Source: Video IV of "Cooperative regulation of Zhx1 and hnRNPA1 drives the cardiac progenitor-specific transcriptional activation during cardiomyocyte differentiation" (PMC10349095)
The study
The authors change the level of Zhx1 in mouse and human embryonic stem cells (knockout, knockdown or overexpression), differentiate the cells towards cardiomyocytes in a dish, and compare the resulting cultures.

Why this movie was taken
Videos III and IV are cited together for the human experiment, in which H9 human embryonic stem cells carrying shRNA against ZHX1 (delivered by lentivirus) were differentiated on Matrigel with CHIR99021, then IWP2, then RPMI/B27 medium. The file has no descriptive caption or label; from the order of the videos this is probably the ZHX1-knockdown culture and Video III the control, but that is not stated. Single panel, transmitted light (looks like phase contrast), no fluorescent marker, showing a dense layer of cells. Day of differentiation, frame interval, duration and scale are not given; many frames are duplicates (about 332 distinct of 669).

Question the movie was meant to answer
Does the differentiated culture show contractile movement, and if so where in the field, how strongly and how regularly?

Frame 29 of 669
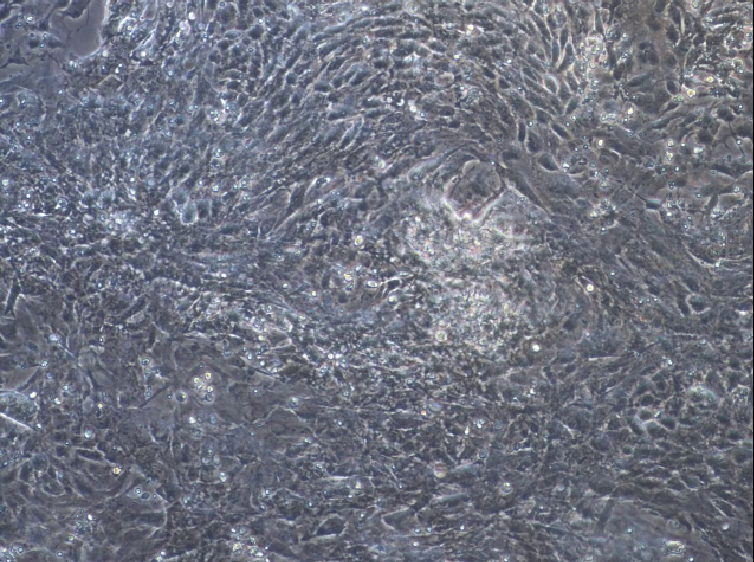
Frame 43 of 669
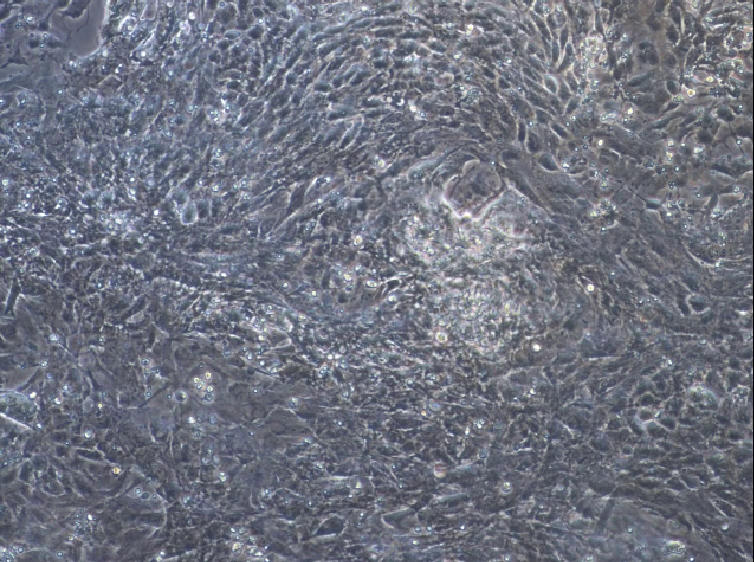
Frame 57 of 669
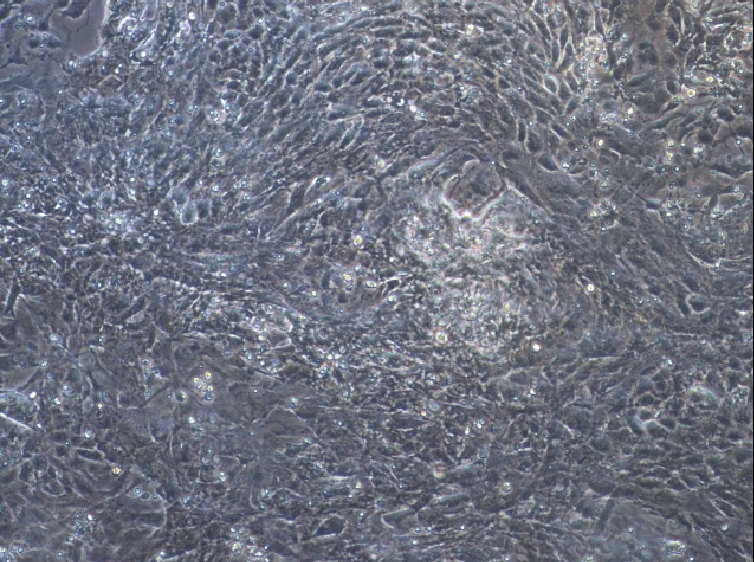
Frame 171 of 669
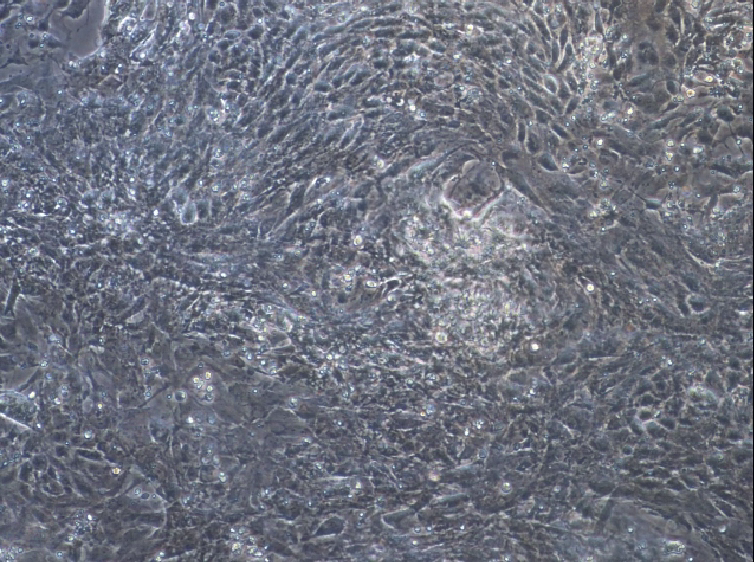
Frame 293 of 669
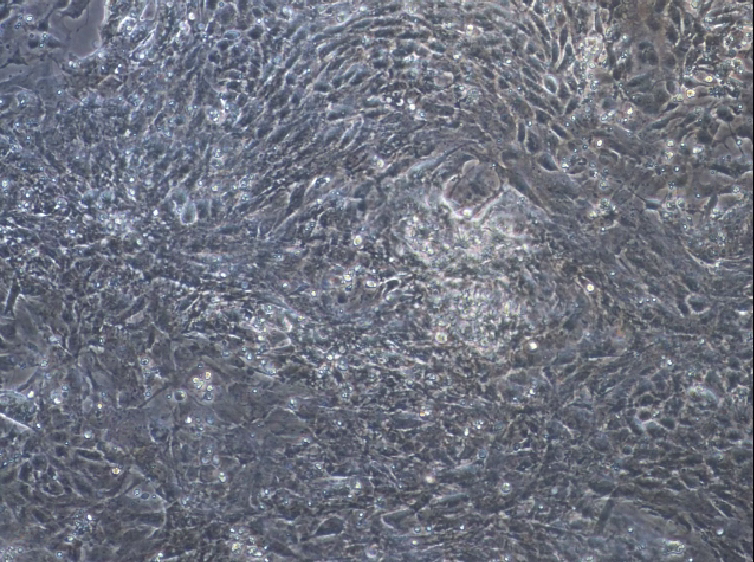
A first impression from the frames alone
Two separate beating islands appear to go from slipping in phase to a near-locked rhythm, with the small one leading. The measured onsets in the notes put the gap group about 6 frames after the mound at the first beat, level at the second, 12 ahead at the third and level at the fourth. From about frame 271 it is always 6 to 12 ahead. Its intervals over that later part are about 54 to 58 frames (mean 56). The mound's intervals fall from 66 and 62 toward a mean near 56 over its last five, so the mound seems to converge on the rate of the smaller group. Two unconnected pacemakers with different rates should keep drifting apart. Convergence followed by a bounded lead is what weak coupling would give, electrical through quiet cells or mechanical through the layer, with the small group acting as pacemaker. This goes beyond the notes, which left shared rhythm and coincidence equal. The case is limited to about seven later beats, and the gap signal is only about a quarter as large as the mound's.

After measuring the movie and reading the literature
Small beating patch's edge may answer distant clump
In one heart-cell culture, a small beating patch and a large clump separated by motionless cells keep nearly the same rhythm, and in 7 of 11 beats the patch's edge moves a second time just after the clump, which hints at, but does not prove, signalling across the still layer.

What cannot be settled comes first. The movie has no voltage or calcium signal, no intervention and only eleven shared beats in one field, so coupling, its route and its direction remain inference.

The timings in the finding are confirmed. A large mound and a small patch beside the cell-free gap beat separately, with a belt of motionless cells between them. The patch core is about 6 frames late at the first beat and ahead in the other 10 of 11; over the last six intervals the rates agree, 56.7 and 56.9 frames.

The step from slipping to locking is weaker. The patch's right edge moves before its core; timed from the edge, the first beat is level with the mound and the lead runs 0, 2, 16, 4, 6, 6, 12, 12, 8, 12, 8. Shuffled intervals give a range this small in 6-10% of cases; only the late window, chosen after looking, reaches 1%. Neither site's next interval depends detectably on the lead. Two steady clocks of similar rate would do. Sites in Videos I and II have different rates, so a match is not automatic.

Better, though limited, evidence lies at the patch edge. It moves 19 times while the core moves 12 and the mound 11, at every detection threshold from 0.2 to 0.4. The second movement, in 7 of 11 beats, follows mound onset by 4.3 +/- 1.4 frames (r=0.93, permutation p=0.003, n=7), and the raw kymograph shows it plainly. Cells in between stay at the noise level, which argues against simple drag.

The main objection is that this movement also begins as the core relaxes, in 5 of 7 beats at the same sampled frame. It could be an unmasked earlier contraction. Against that, the core relaxes without it in 4 of 11 beats, the core pulls the edge in the same direction as the twitch, and mound timing keeps the stronger partial correlation, 0.81 against 0.34, on seven points. A few double-peaked blocks also occur in the other four movies, mostly two-phase motion between neighbouring domains or noise.

I judge partial communication between the mound's network and this patch border somewhat more likely than not. Nothing shows the small patch pacing the mound.

The passages and figures of the source paper that I could open use the video only for differentiation efficiency. Fibroblast-bridged synchrony that comes and goes is published, as are modelled fibroblast-mediated premature stimuli and phase resetting of stem-cell cardiac spheroids. This is a new case of a known kind. The video is unlabelled, so no link to ZHX1 can be made.

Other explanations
(1) Superposition or rebound: the edge stays contracted and reappears when the core lets go (about 25%). For: second twitch starts at core relaxation in 5 of 7 beats at zero lag; border blocks with two peaks exist in Video I. Against: core relaxes without it in 4 of 11 beats; core pull at the edge is leftward, the same direction as the twitch, so should add, not mask; mound timing keeps the larger partial correlation, but n=7. 
(2) Two independent clocks with similar rates, as the whole story (about 12%; it may well explain the bounded lead even if the edge is linked). For: p 0.06-0.10, slow drift, no phase-dependent correction. Against: edge twitch timed to the mound; sites in Videos I and II have unmatched rates. 
(3) Fixed-delay afterbeat (about 3%). Delay ranges 12-20 frames and tracks the mound. 
(4) Passive pull across the layer (about 3%): motion between is at null level and the edge moves as a local convergence. Weak strain signalling is not excluded. 
(5) Off-field common driver (about 5%): cannot be tested in this field. 
(6) Compression or held-frame artefact (about 2%): coherent direction, visible in the raw kymograph.

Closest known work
Nearest: PMC3123623 (passages opened): cardiomyocytes linked by cardiac fibroblasts synchronise with delays (about 0.7-11 ms) and lose and regain synchrony. Same: communication through non-beating cells, intermittent synchrony. Differs: designed single-cell chains, no double-moving border. Left as new: only the border that moves with its own patch and again after a remote clump, 7 of 11 beats, in one hESC-derived field. 
PMC8178324 (passages opened): joined clusters (mouse primary, hES) synchronise to an interval longer than either; direct contact, and here the mound speeds up. 
PMC10891142 (passages opened): simulated fibroblast bridges giving delays and premature stimuli; model only. 
PMC12900431 (passages opened): phase response, entrainment and modulated parasystole with hiPSC-CM spheroids; imposed light stimuli. 
PMC4710702 (passages opened): regional calcium synchrony in iPSC-CM clusters. 
PMC8313529, PMC5797104: abstracts only, mechanical communication and entrainment.

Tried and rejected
Against the reading: mound-time template projected on the patch over the whole movie gave correlation 0.18 at zero lag (best 0.35), not above circular shifts (max 0.41). Next mound interval vs lead rho=-0.30, p=0.40; next patch interval vs lead rho=0.47, p=0.17: no restoring force shown. Edge-based lead range p=0.10. Second twitch coincides with core relaxation (zero lag in 5 of 7). The double-twitch scan is not specific: other blocks here and a few in every other movie pass it. Mound speeding trend only borderline (rho=-0.62, p=0.054). Revised: my first hand-read latency of 4.6 +/- 1.5 and r=0.90 became 4.3 +/- 1.4 and r=0.93 with automatic detection. First flow script returned nothing and was rewritten.

